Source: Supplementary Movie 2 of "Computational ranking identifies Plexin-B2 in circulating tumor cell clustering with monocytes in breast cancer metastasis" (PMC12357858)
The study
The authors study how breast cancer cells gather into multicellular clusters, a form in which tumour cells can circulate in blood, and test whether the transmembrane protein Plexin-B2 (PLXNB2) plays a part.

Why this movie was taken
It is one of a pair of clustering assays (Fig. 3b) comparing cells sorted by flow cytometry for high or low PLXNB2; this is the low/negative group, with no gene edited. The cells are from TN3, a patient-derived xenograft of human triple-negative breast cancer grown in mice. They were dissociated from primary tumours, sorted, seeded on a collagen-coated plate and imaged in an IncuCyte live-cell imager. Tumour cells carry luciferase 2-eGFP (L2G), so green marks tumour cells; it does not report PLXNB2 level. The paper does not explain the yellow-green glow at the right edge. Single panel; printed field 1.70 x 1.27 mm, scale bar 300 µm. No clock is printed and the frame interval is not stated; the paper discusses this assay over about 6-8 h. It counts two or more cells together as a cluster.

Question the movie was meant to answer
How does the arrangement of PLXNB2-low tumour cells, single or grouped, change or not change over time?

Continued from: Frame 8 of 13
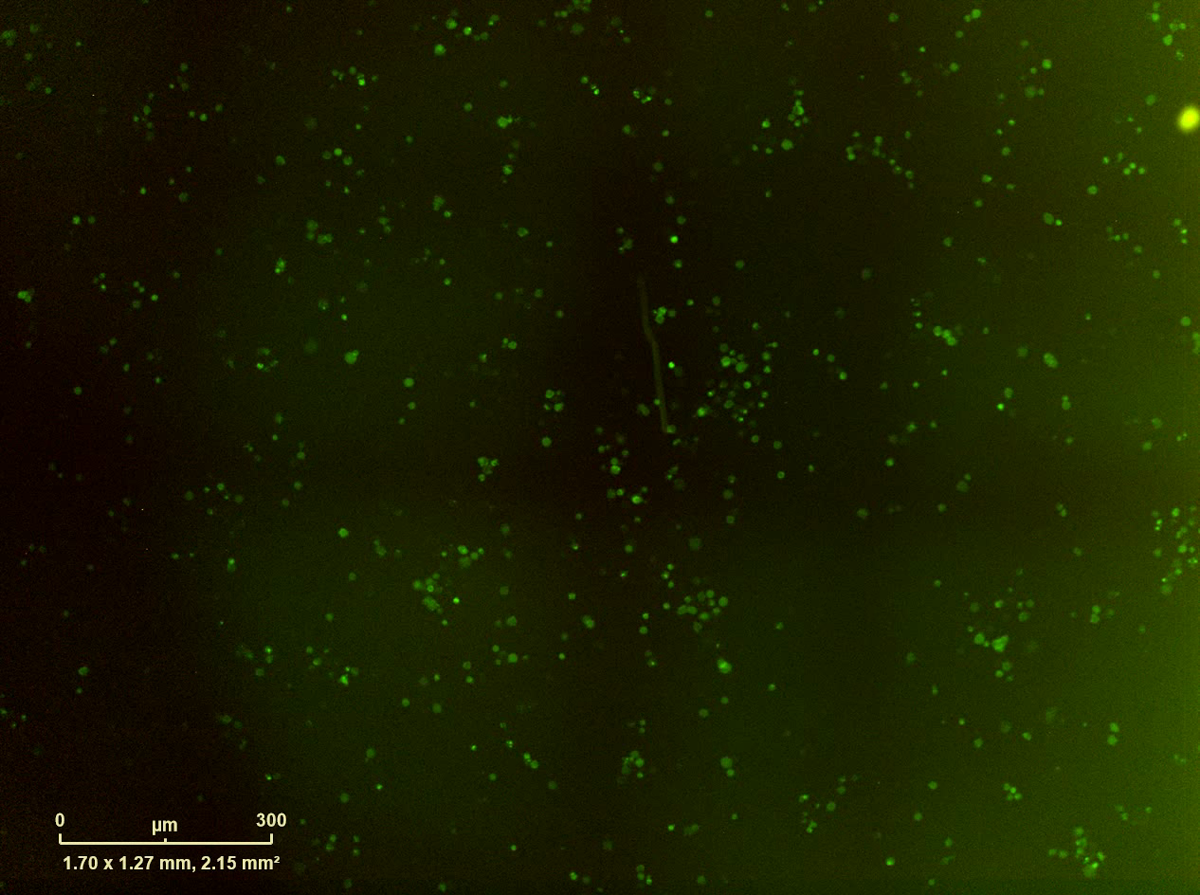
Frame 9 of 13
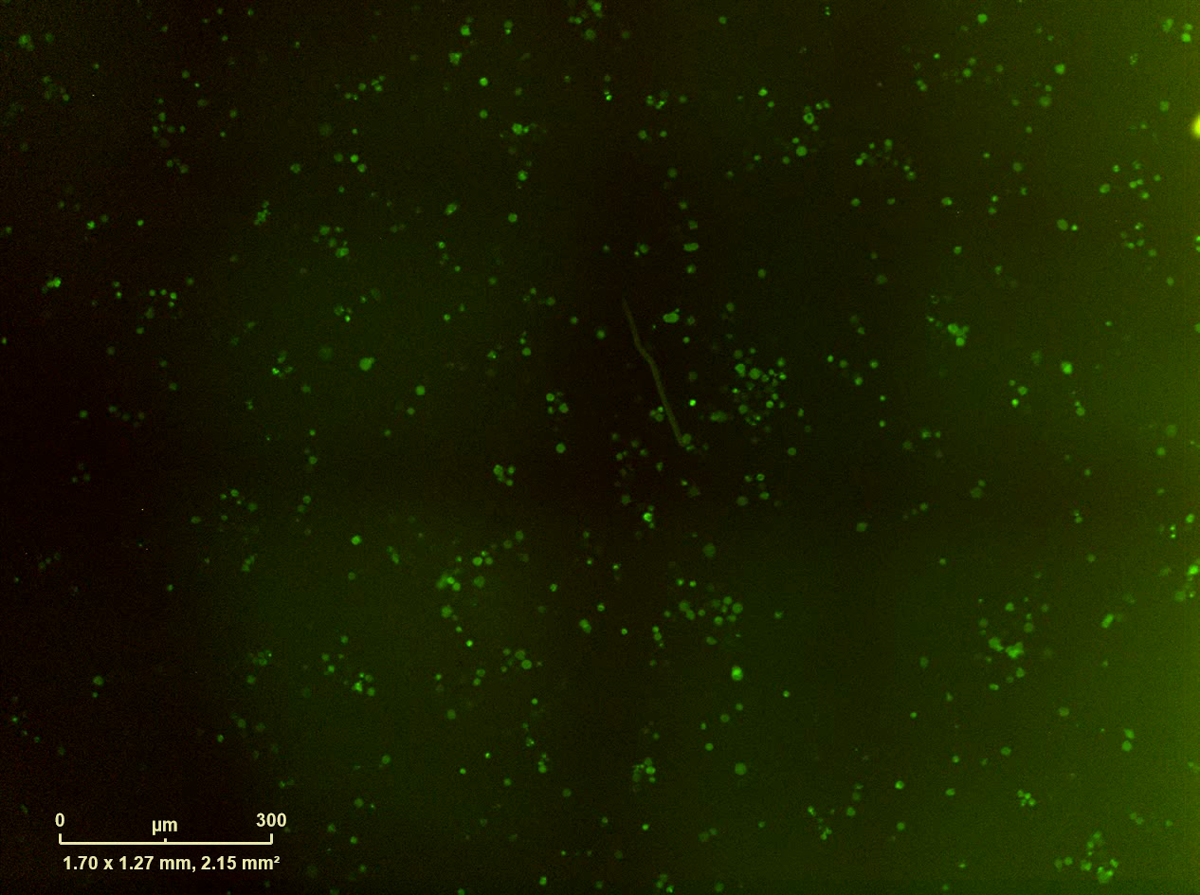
The PLXNB2-low cells still rearrange without building many larger clusters, yet the firmest contacts are drawing closer. Most of the field has shifted together by roughly 20-25 µm, so that part is probably stage offset, and the group lost at the glowing side has left view rather than dispersed. Against that shift, the tight triplet between the fibre and the glow, long resolvable as three cells, has rounded into one brighter body about 20 by 16 µm, down from 25 by 15 µm. That fits adhesion with cortical tension, or cells riding over one another.

The row of three larger cells has bent into a compact clump again, with a dimmer cell at its side. Folding, straightening and refolding without separation strengthens the case for adhesive contacts that pivot under flow. The fibre's further swing supports continuing medium movement nearby.

Contacts elsewhere remain weak. The third neighbour that a pair near the glow seemed to have gained no longer sits against it, although the pair still touches, and the mismatched pair has opened slightly. The large loose group beside the fibre covers slightly less area without gaining cells, so this is not yet aggregation. Most cells remain round, single or in small groups.

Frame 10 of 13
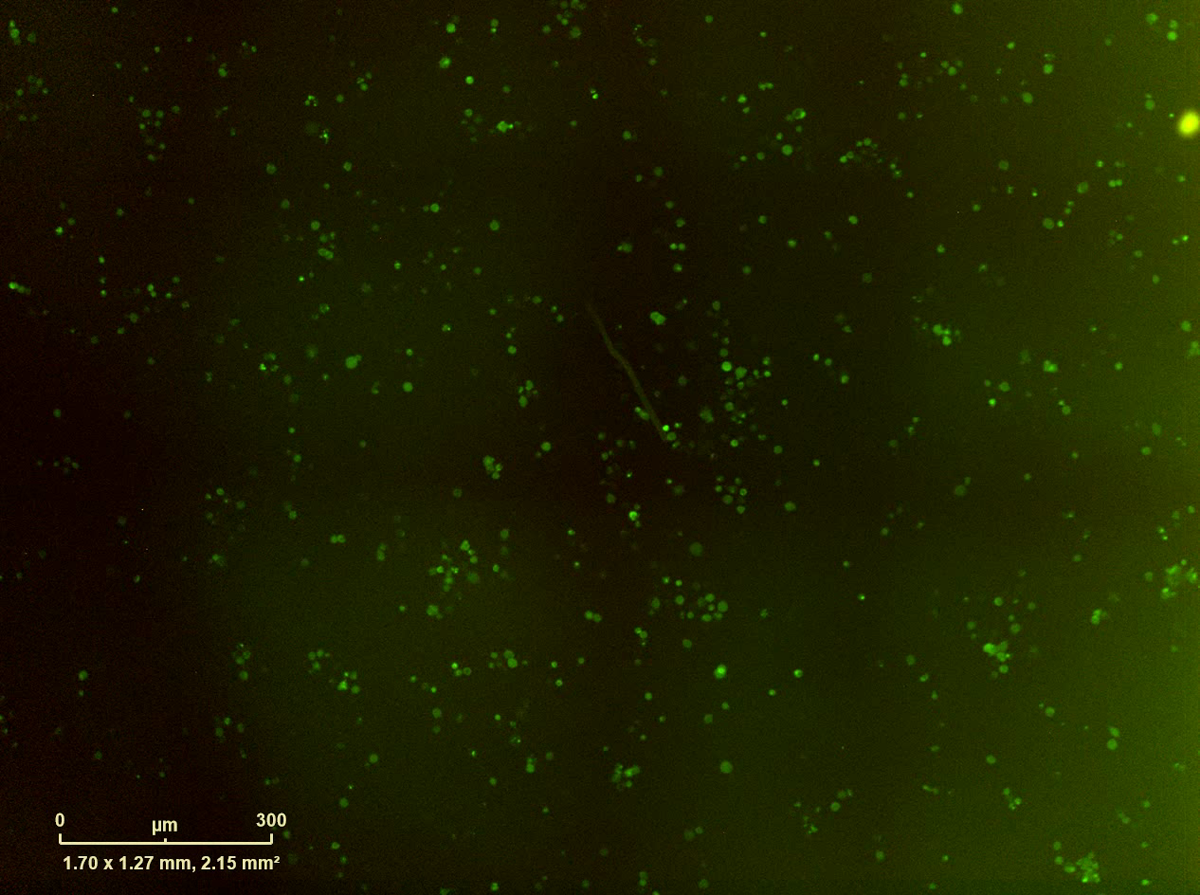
The PLXNB2-low cells still sort into a few durable contacts and many weak ones, and two durable clumps now join. Between the fibre and the glowing edge, well away from the glowing object, a compact clump and its smaller neighbour, whose centres were about 28 µm apart, have become one continuous aggregate about 42 by 26 µm. This is local growth by merging of groups rather than by recruiting singles.

The glowing object and most cells have shifted together by roughly 20 µm, so its full return to view, and a group newly exposed beside that edge, are not new aggregation. Against that shift, the clump formed from the row of three larger cells stays bent and compact, although its dimmer companion is less closely joined. The tight triplet stays in one piece, slightly elongated again, so its rounding is not rigid. Near the glow, a small pair stays touching while loose cells around it are no longer beside it, as expected if adhesion holds the pair and those neighbours were merely close.

A separate loose trio near the tight triplet has opened from gaps of about 18 µm to about 25 µm. The dense group beside the fibre has also thinned. The fibre's upper end has swung farther than the cells shifted, so local medium movement probably helps part weak contacts. Most cells remain round and single or loosely grouped.

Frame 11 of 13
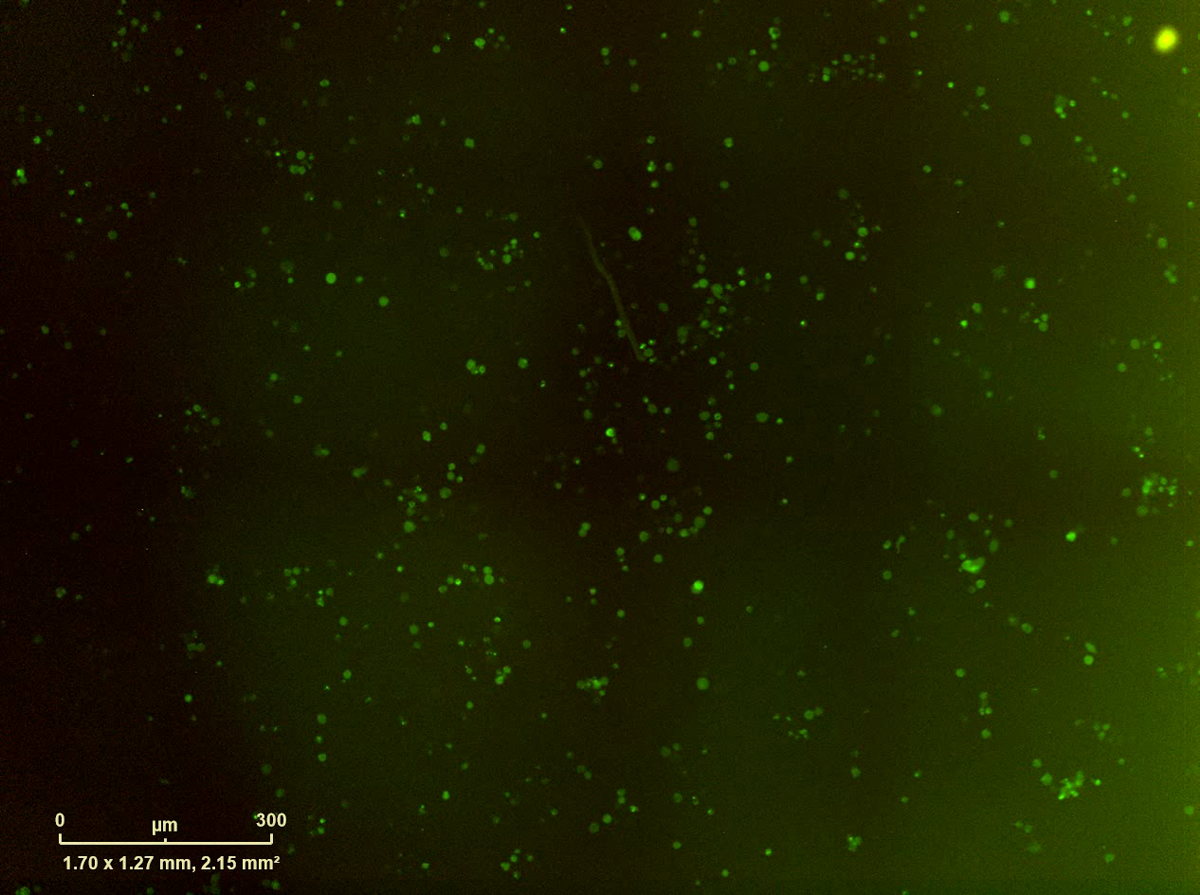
The PLXNB2-low population still shows no general aggregation, but its firmest contacts compact further. Most cells, the fibre and the glowing object shift together by about 120 µm, the largest offset so far and far too uniform for migration. The PLXNB2-high movie jumps by the same amount at this step, so it is the stage.

Against that shift, several groups keep their places and their cohesion: the bright body well below the fibre, the merged aggregate between the fibre and the glowing edge, and the group newly exposed at the glowing side. The tight triplet is again one compact bright body about 18 µm across, and a pair nearer the edge has shortened from about 25 to 19 µm into a single rounded body. This fits adhesion with cortical tension, although stacked cells would look similar. The pair beside the rounded triplet now has a third small neighbour.

Weaker contacts give way. The clump from the row of three is gone from its expected place, and a looser group of similar cells lies about 80 µm away, probably the same cells carried and opened by flow. The mismatched pair has parted, and the loose trio has lost a member. The group beside the fibre holds about the same number of cells.

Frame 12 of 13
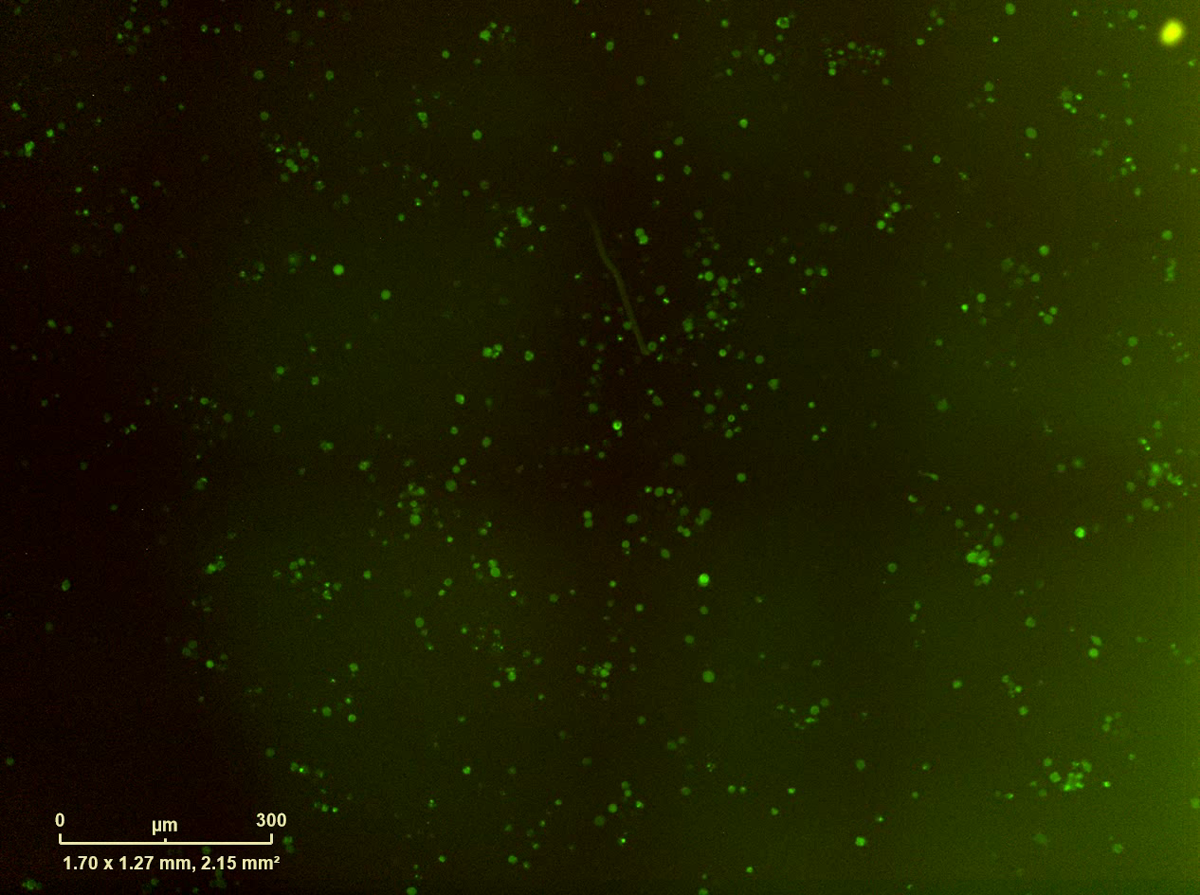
Small groups of PLXNB2-low cells are again moving as units, while other contacts part and the population stays dispersed. The glowing object and many cells share a shift of only about 13 µm. Against that, four or so cells between the fibre and the glow, probably those from the former row of three, have travelled roughly 45 µm with their arrangement largely intact, leaving a nearby single cell almost in place. Adhesion could explain this, although flow could carry close neighbours together.

The rounded body made from the tight triplet is no longer there. Two bright cells about 40 µm apart lie nearby, so it has probably come apart, which would mean its members were closely packed or overlapping rather than fused. The body well below the fibre and the rounded pair nearer the edge persist, the pair now nearly circular at about 18 µm across, and the merged aggregate holds together.

A pair and a touching triplet on the other side of the fibre also hold, each moving about 15 µm. In the loose arc above them, about three cells have drawn into a tight clump, but earlier tightenings often reversed. The knot at the fibre's lower tip has opened, so its cells were weakly bound. The dense group beside the fibre shows no clear net growth.

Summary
These PLXNB2-low tumour cells, dissociated from a xenograft, have to re-form contacts while only partly anchored to collagen. Cells that stay round can be displaced into neighbours, and a meeting becomes a cluster only if adhesion outlasts the forces that part it. The movie prints no clock, so timing is by frame; the paper discusses about 6-8 h, and frame 13 repeats frame 12. Frame 1 shows mostly dispersed cells with some pairs and small groups already present. In frames 2-4 many displaced cells move the same way, which fits slow medium drift; that bias then fades. A few cells meet and some contacts open, including a triplet that forms by frame 5 and is lost in frame 6. Frame 6 brings the largest redistribution, and a loose group assembles beside the fibre. From then on most contacts stay reversible: a three-cell row folds, straightens and refolds (frames 7-9), then moves and opens (frame 11). A minority firm up. A trio well below the fibre compacts over frames 4-7 into one bright body that lasts to frame 12; a pair near the edge does so by frames 11-12; two clumps merge in frame 10. The tight triplet rounds up by frame 9 but has probably come apart in frame 12. Stage offsets of about 20 µm, and 120 µm in frame 11, also occur in the PLXNB2-high movie.

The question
The movie answers this largely for the population and less well for single cells. PLXNB2-low cells begin mainly single or in small groups and end so. Cells with a resolved neighbour within 18 µm make up 29% at the start and 27% at the end, against 22-23% expected from chance positions. Loose crowding rises: about 22 cells have four or more neighbours within 35 µm in frame 1, 36 in frame 6 and 45 in frame 12. Separate bright objects fall from 331 to 274 while their total area drops only about 4%, consistent with some merging, though this depends on the brightness cutoff. Clustering is limited but not absent. In the PLXNB2-high movie, larger objects (over 350 µm²) hold 27% of bright area in frame 1 and 35% in frame 12, against 3% and 11% here. The groups therefore differ from the first frame, so later differences are partly inherited from seeding or dissociation. These are single fields of sorted cells; assigning the difference to PLXNB2 needs edited or rescued lines.

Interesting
First, a few contacts compact into rounded bodies while most only hinge. Their fluorescence also rises as they shrink, which stacking alone should not do if light from all depths is collected; added cells, better focus or rising eGFP might. In human stem cells, Plexin-B2 alters contractility and cell-cell adhesion (PMC8517024), so these could be cells that kept more PLXNB2. Confidence is moderate for compaction and low for the cause. Confocal imaging with membrane, F-actin and PLXNB2 labels would test it.

Second, some loose groups stay together despite visible gaps, such as the one beside the fibre. Unlabelled mouse stromal cells, matrix remnants or DNA from dead cells might link them, or slow flow might simply gather them. Hyaluronan links triple-negative cells without adherens junctions in other work (PMC12881594). Confidence is low. Phase contrast, a mouse-cell marker, DNase and hyaluronidase would separate these.

Third, cells stay rounded throughout, and a few signals look grainy or fragmented (frames 7 and 9). Dissociation damage, weak integrin engagement or apoptosis could limit clustering independently of PLXNB2. Confidence is moderate for poor spreading and low for apoptosis. Caspase and viability dyes, and integrin staining in both sorted groups, would test this.

